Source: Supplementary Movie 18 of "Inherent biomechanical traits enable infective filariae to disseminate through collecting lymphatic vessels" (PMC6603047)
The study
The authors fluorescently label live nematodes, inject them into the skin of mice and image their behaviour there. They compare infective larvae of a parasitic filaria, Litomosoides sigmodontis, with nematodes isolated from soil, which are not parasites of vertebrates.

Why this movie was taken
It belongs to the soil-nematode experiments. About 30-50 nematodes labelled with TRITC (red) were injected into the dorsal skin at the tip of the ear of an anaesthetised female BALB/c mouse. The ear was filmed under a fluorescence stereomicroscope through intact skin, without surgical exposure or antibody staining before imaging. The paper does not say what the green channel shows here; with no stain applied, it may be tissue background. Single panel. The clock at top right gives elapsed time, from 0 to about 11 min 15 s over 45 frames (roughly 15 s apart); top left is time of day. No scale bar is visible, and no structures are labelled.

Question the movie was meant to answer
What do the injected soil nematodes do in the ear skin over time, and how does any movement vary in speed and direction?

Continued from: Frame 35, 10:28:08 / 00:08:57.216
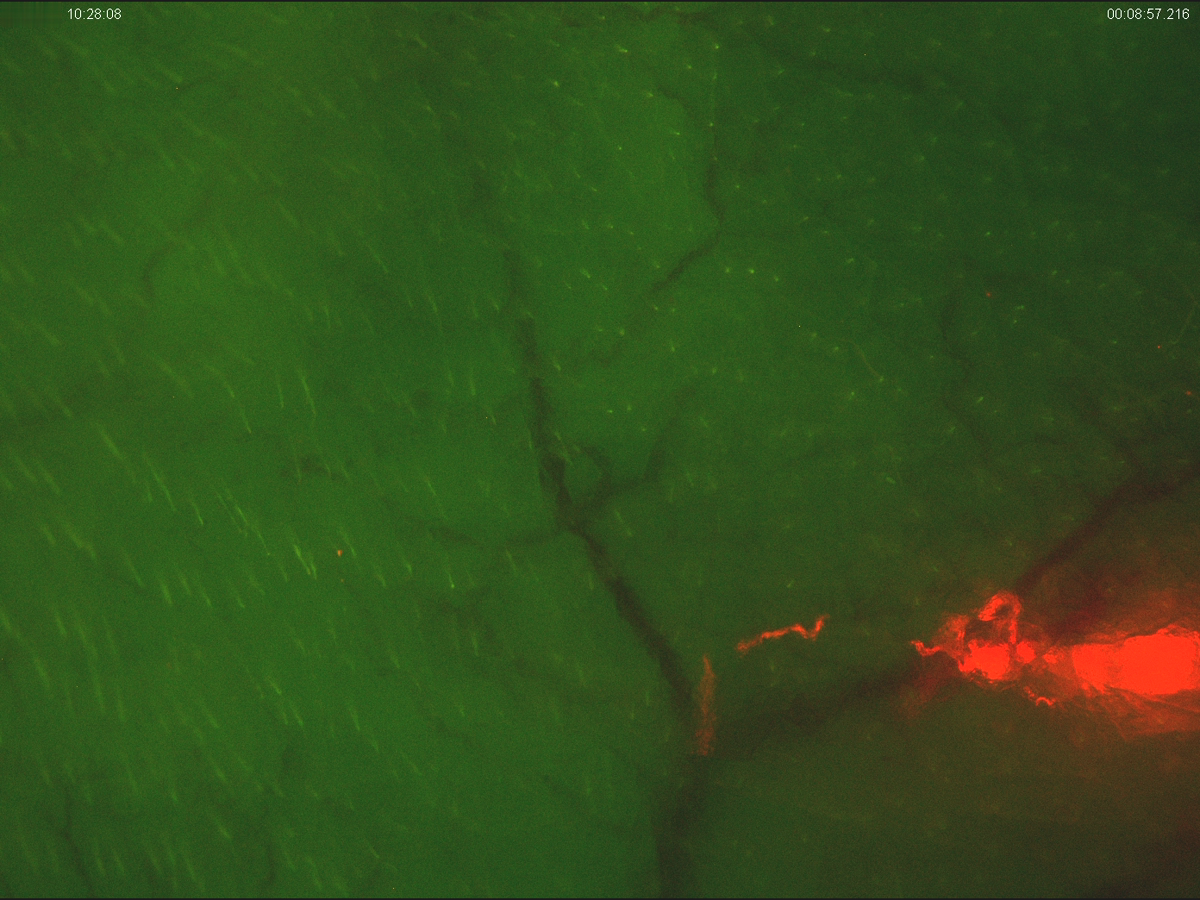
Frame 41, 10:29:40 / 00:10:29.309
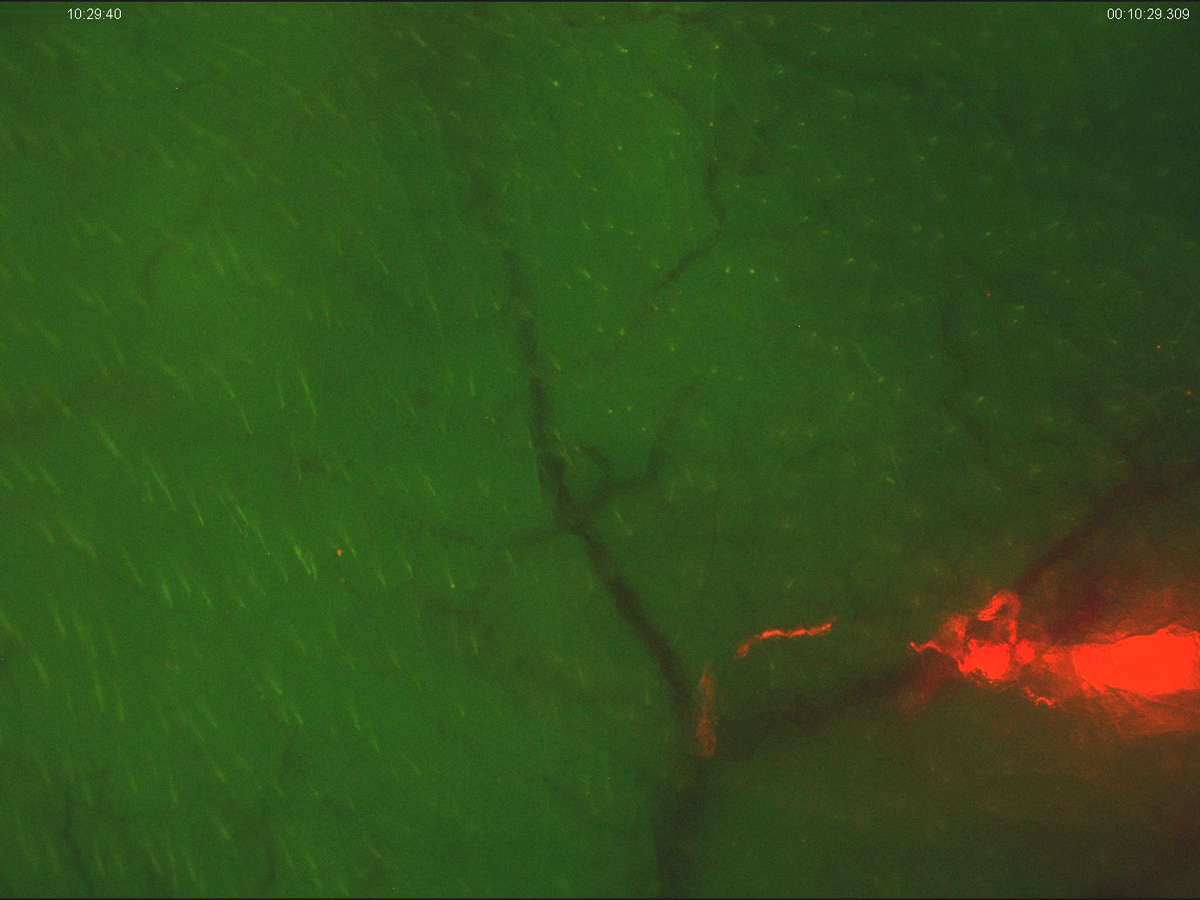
The uncoiled worm straightens again without travelling, which looks like a second turn of the flatten-and-rebend cycle seen earlier. It keeps its rear trough at first, then opens it over roughly half a minute. The short limb behind the trough swings into line, leaving the rear nearly straight. Its span grows by about a tenth, mainly because the tail extends back toward the deposit, while the leading end stays near the same place and bends more steeply toward the vessel fork. Relaxing the muscle that held the bend, helped by the springy cuticle and internal pressure, could produce this. Active contraction on the opposite side could too.

The free worm pauses again at the vessel junction: its front hardly advances and its rear draws in only slightly, so reaching the fork did not lead to sustained travel. The worm at the deposit margin gains a second bend along its exposed part, but its tip does not move outward. All three remain capable of changing shape while making almost no progress, so inactivity alone cannot explain their pauses.

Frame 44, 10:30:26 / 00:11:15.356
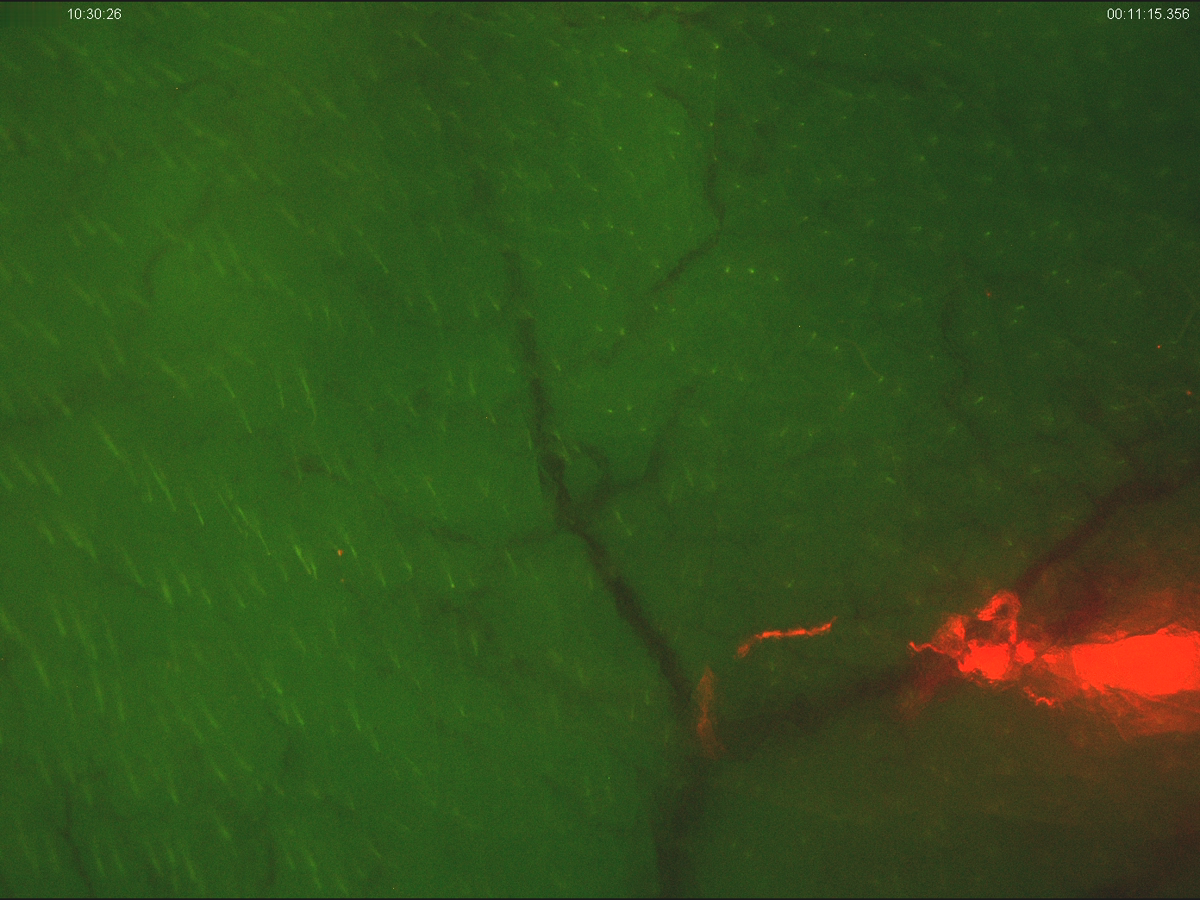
The free worm at the vessel junction swings its leading end from side to side without crawling forward. Over about 30 s that end bends to one side and brightens at its tip, then 15 s later it lies on the opposite side and looks fainter, while the rear hardly moves. Alternating contraction of opposing body-wall muscles would produce this swing. It may be probing for a gap, and the brightness change may mean the tip tilts in depth, but neither is certain.

The uncoiled worm holds its straightened posture, with no new bend or bout of travel. The worm at the deposit margin flattens its exposed part, briefly hooks the tip, then extends again, still attached.

The movie thus ends with local flexing. Overall, these soil nematodes can travel through ear dermis, but in short, individual bouts with turns and long pauses. It does not show directed migration or entry into a vessel.

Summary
Soil nematodes in mouse ear dermis moved by bending their bodies, presumably with longitudinal body-wall muscle working against a pressurised body cavity and elastic cuticle. Bends give thrust only when the tissue resists them, so muscle activity and travel often separated. Most label stayed in the presumed injection deposit; two worms travelled visibly outside it. The free worm advanced about one body length in the first minute, turned sharply toward the vessel fork, then slowed by 3:04. It nearly stalled beside the large vessel, crept over the junction by 8:57, and ended swinging its leading end. The second worm began folded, extended a thin end by 3:04, uncoiled by 4:36 and travelled as a whole by 6:24, including a burst of about half a span within some 15 s. After that it flattened, rebent and straightened again with little travel. A third worm flexed throughout but remained attached at the deposit margin. Of the other labelled strands there, one loop slowly changed shape in the first five minutes and one bent strand hardly moved.

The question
The movie answers this partly. It clearly shows that some soil nematodes crawl through ear skin: the free worm changes place and direction between 0:00 and 3:04, and the folded worm leaves its original site between 3:04 and 6:24. Speed varies within and between worms. This movie has no scale bar, but the study's later recording of the same vessels has one, and matching the two gives worms about 0.45 mm long. The free worm's front then made about 6 micrometres per second in its first minute and the worm under 1 after 3:04, while the second worm's burst reached about 10. Direction changes by a sharp turn early in the free worm and by smaller swings later. Both approach the vessel fork, but two worms cannot establish attraction, and no vessel entry is shown. Without depth information or resolved worms in the deposit, true three-dimensional speeds and the moving fraction remain unknown.

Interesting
First, the uncoiling worm kept its rear in the old fold while its body slid past bends that stayed nearly fixed in the tissue. It may push against matrix or reuse a channel it opened. I am moderately sure of the pattern, less of the cause; second-harmonic collagen imaging with a tracked midline could test it.

Second, both travellers lost progress while still changing shape, one beside the large vessel and one short of it. Poor grip, denser matrix, reduced muscle drive, warmth or the excitation light could contribute; blue light, though not green, halts forward crawling in another free-living nematode, Pristionchus pacificus (PMC11563456). The stalls are clear, their cause is not. They need not be final: in the later recording of this ear, the second worm goes on past the line of the vessel. Comparing worms in collagen gels of different stiffness, temperature and illumination would separate these causes.

Third, the free worm became fainter after its turn and stayed so. By 3:04 its leading part also looked about twice as wide as its rear, while a nearly motionless labelled strand at the deposit kept its brightness. Bleaching or dye loss would dim a worm without blurring it, so a move deeper, out of focus and behind more scattering tissue, is the likelier reading. The second worm's apparent shortening when it flattened also hints at bending in depth. My confidence in a depth change is moderate to high for the free worm; two-photon stacks with labelled vessels would measure depth and show whether worms lie beside, beneath or inside vessels.

